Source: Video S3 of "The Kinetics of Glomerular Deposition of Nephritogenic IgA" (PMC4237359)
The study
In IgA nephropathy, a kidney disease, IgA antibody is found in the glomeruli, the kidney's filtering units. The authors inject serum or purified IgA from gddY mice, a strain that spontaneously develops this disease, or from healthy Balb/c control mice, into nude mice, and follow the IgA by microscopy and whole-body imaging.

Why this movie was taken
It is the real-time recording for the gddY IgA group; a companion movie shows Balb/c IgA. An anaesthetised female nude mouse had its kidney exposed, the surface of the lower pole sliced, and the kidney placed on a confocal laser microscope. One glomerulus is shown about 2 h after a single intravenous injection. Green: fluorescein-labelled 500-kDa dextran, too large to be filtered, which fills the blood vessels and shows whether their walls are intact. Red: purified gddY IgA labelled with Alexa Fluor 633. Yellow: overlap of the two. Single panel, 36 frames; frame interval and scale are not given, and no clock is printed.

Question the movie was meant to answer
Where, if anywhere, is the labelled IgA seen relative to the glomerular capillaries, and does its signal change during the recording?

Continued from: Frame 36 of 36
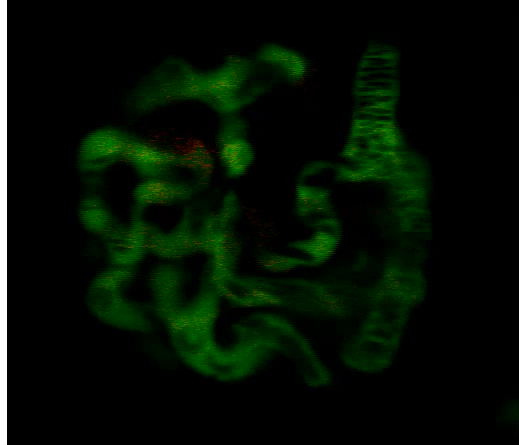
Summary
A glomerulus filters plasma from a capillary tuft while its vessel walls normally hold back very large molecules. In this tuft, about 2 h after injection, the 500-kDa dextran outlines perfused capillaries throughout frames 1-36; real times are unknown because no frame interval is given. Blood cells probably displace labelled plasma: the round capillary is full at frame 9, a ring at 14 and full at 20 and 36, and the curved capillary's gaps keep rearranging. The central limb's plasma also shifts between the lower loop and the crossing capillary. Linked changes in separate vessels suggest that slight tissue movement contributes: a frame-by-frame alternation around frames 21-25, and one altered state held from 28 to 32.

Against this changing plasma, gddY IgA occupies fixed places from the first frame: a strong patch over and beside a curved loop, a fainter one between loops, and a weak spot outside the upper loop's tip. All flicker without moving or steadily growing. Other IgA specks rise and fall with dextran, as plasma IgA or bleed-through would. Dextran shows no visible bulk leak.

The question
The movie answers this partly. IgA lies over and just outside one capillary loop, and in dextran-free spaces between loops and beyond the upper loop's tip. Persistence while neighbouring plasma changes, notably at frames 11-14, favours retention in mesangium or capillary wall over free plasma. In related work, nude mice given IgA immune complexes show deposits in both places (PMC9395370). The patch between loops fades at frame 28, recovers at 29 and is diffuse at 36. It is about a sixth dimmer in the last nine frames than in the first nine, which bleaching or focus could cause, so neither accumulation nor clearance is shown. Without wall or mesangial markers the compartment is unproven, and deposition itself came before the recording. In the Balb/c companion, IgA signal lies mostly inside dextran-filled capillaries, but one tuft each, at different settings, cannot show that retention is specific to gddY IgA.

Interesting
1. Retained IgA is focal in this plane. The companion three-dimensional view appears to be of this same tuft: it shows IgA beside the round capillary, as here, and more IgA-rich segments at other depths, so one plane undercounts it. Local mesangial access, flow or a mesangial target could select these sites; an antibody derived from gddY mice bound a mesangial-surface protein in other work (PMC10853438). I am fairly sure of the pattern and unsure of the cause. Z-stacks with mesangial and endothelial markers, followed by electron microscopy, would test it.

2. Overlap inside capillaries is uneven. At similar dextran brightness, the crossing capillary's inner end and the inner bend of the curved loop beside the main patch carry several times more IgA signal than the lower loop. Evenly mixed plasma IgA or simple bleed-through should not do that; bound IgA just above or below the plane might. I am moderately sure. Single-label controls and finer depth sections would test it.

3. An arched channel repeatedly joins the curved capillary to the wide vessel (frames 1, 14, 20 and 36), while fine bands cross that vessel. The wide vessel runs out beyond the tuft, so it may be an arteriole, with cells moving faster in it. The branch is very likely; the vessel's identity and relative speed are guesses. Three-dimensional tracing and line-scan velocimetry would test them.

